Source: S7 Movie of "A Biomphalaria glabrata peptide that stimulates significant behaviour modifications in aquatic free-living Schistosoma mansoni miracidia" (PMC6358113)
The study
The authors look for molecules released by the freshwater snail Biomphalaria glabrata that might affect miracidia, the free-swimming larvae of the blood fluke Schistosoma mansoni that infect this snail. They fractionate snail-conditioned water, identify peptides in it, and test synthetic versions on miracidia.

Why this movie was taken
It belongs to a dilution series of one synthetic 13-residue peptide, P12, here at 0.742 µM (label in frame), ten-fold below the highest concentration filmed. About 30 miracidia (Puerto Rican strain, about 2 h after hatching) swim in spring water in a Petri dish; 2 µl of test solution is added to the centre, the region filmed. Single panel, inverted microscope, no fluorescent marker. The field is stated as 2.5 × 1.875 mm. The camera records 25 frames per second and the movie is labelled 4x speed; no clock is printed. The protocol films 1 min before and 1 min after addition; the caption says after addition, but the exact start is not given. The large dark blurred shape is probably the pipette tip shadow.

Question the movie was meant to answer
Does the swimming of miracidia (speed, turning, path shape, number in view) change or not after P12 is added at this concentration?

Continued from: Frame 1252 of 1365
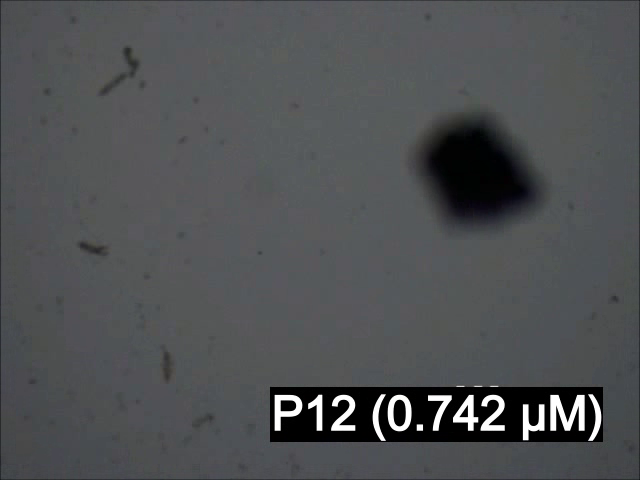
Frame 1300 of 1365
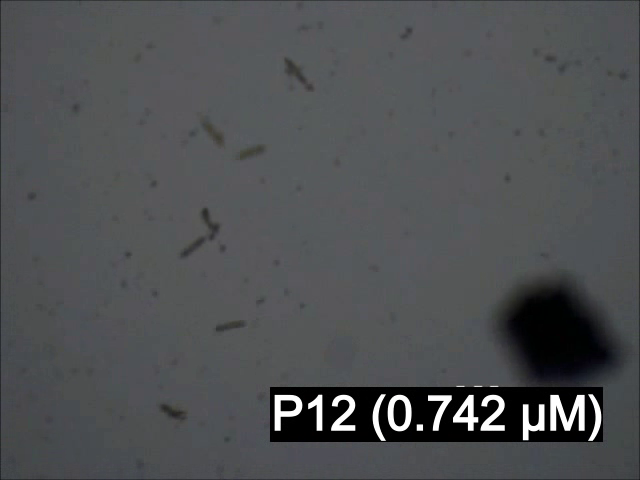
The miracidia are still mostly anchored, and the holding occurs on more than one side of the dish mark. Measured against the mark or neighbouring bodies, six on the near side keep their places within about 30 µm whenever they are in view. Holding does not mean inactivity: the upper limb of the V straightens to meet its partner, then bends again, probably through body-wall muscle. A pale larva above it keeps one position and angle, so sticking or exhaustion is plausible there.

A second V and a curved larva also keep their places on the other side, about 1.3 mm from the mark, extending the loose arc. P12 could cause this arrest, but debris or bottom contact could too.

Exchange persists. A rounded body vanishes and straight larvae appear nearby, possibly one animal levelling out and cruising. Another straight larva occupies a spot below the V that was empty two looks earlier. All seven in view sit in the arc, so lingering remains the dominant state without total paralysis.

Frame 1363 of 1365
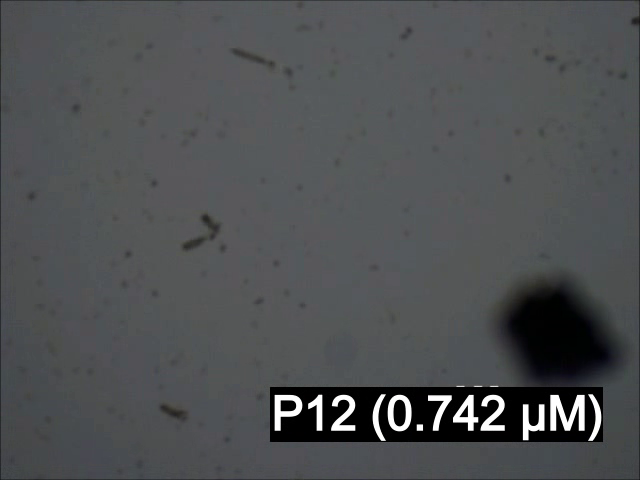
The miracidia are losing part of their local group: two held larvae let go while the view stands still. The pale one, motionless at one angle for many looks, suddenly swims off along its own axis and cruises away on a curving path at about 0.2 mm per three frames. It was therefore neither dead nor exhausted. The uppermost one shrinks to a dark dot beside a debris clump, stretches out, then slides away along its own axis at only about 0.04 mm per three frames, leaving the clump behind. It probably had an end against or caught on the debris until ciliary thrust, perhaps aided by muscle, freed it.

The V pairs two larvae that stay: the upper flexes and both end shorter, from contraction or tilt. The lowest curved body never changes, so it may be inert or debris. Two other larvae cruise through early on, one straight at about 0.25 mm per three frames and one turning, at about 0.13 mm.

Seven bodies fall to four, plus a possible newcomer at the edge. Counts rose from none to two early on to as many as nine after probable delivery, which fits P12 promoting reversible lingering. Without a matched control, surface contact or fatigue cannot be excluded.

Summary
*Schistosoma mansoni* miracidia swim with cilia, steer with body-wall muscles and use sensory endings to search for a snail on limited glycogen. Times are frame numbers, because real time per frame is uncertain. Before delivery (1–124) none to two larvae crossed the view in fast, straight runs of 0.5–1.0 mm per three frames. P12 was very probably delivered between 124 and 145, when a pipette-like shadow came and went and the debris was pushed outward. One larva still crossed straight at 196–202. From about 229 larvae slowed and looped, many at 0.15–0.2 mm per three frames (229–442). One curled larva lingered from 451, crept to a debris speck by 553 and was found at that spot at every later view to the end. Between 628 and 961 more larvae were held by one end, swinging about it or tipping end-on; one made a full circle, and some let go. By 931 six or seven were present at most looks. Sweeps toward the probable water edge found almost none elsewhere (973–1012, 1042–1096). By 1129 a second larva had joined the first at its site, and another pair formed at a second old site. Two held larvae swam free by 1363.

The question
Yes, within this movie swimming changed after probable delivery. Speed fell from roughly 1–2 mm/s to about 0.4 mm/s in many larvae that could be followed (if the file plays at 25 frames per second, sped up fourfold), paths went from straight to looping, and the mean number in view rose from 0.4 to about 1.5–3 (229–553) and then six or seven. Some larvae kept cruising at higher speed. The loops and part of the rise occurred in still views, so reframing does not explain them. Turning has no proper baseline rate, because few larvae could be followed before delivery.

This fits P12 promoting local searching and lingering, but one movie does not prove it. In the companion movie with water from the land snail *Theba pisana*, larvae stayed rare before and after addition, which argues against the drop alone as the cause, although that dish differed. With tenfold more or less P12, larvae also became more numerous but those followed kept about 1.6–1.9 mm/s, so the marked slowing here does not scale simply with dose. In related bioassays plain water had no effect (PMC9114394). Depth, fatigue, debris and lamp changes (562–568, 1102–1105, 1129–1132) remain alternatives.

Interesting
1. Held larvae pivot about one fixed end, within about 10–25 µm, while the rest of the body swings or tips (628–955). They may be pressing the anterior papilla against the dish, as in host probing. The fixed end is well supported; which end it is, and whether this is probing, is not. Side-view, high-magnification imaging could show the contact and whether cilia keep beating.

2. Holding sites are reused. The first site lies at a debris speck, and single larvae at both main sites were later joined by partners to form V-shaped pairs (553–1363). Debris may trap larvae, or peptide or larval secretions may mark the spot. Filtered water, with and without added particles and P12, would separate these.

3. Held larvae formed a loose arc about 1.2–1.6 mm from the dish mark (1252–1300), while the pipette was last seen about 0.7 mm from it. Uneven peptide or displaced debris could produce this. A dyed drop, a scrambled-peptide control and fixed-view, constant-light tracking would test it.

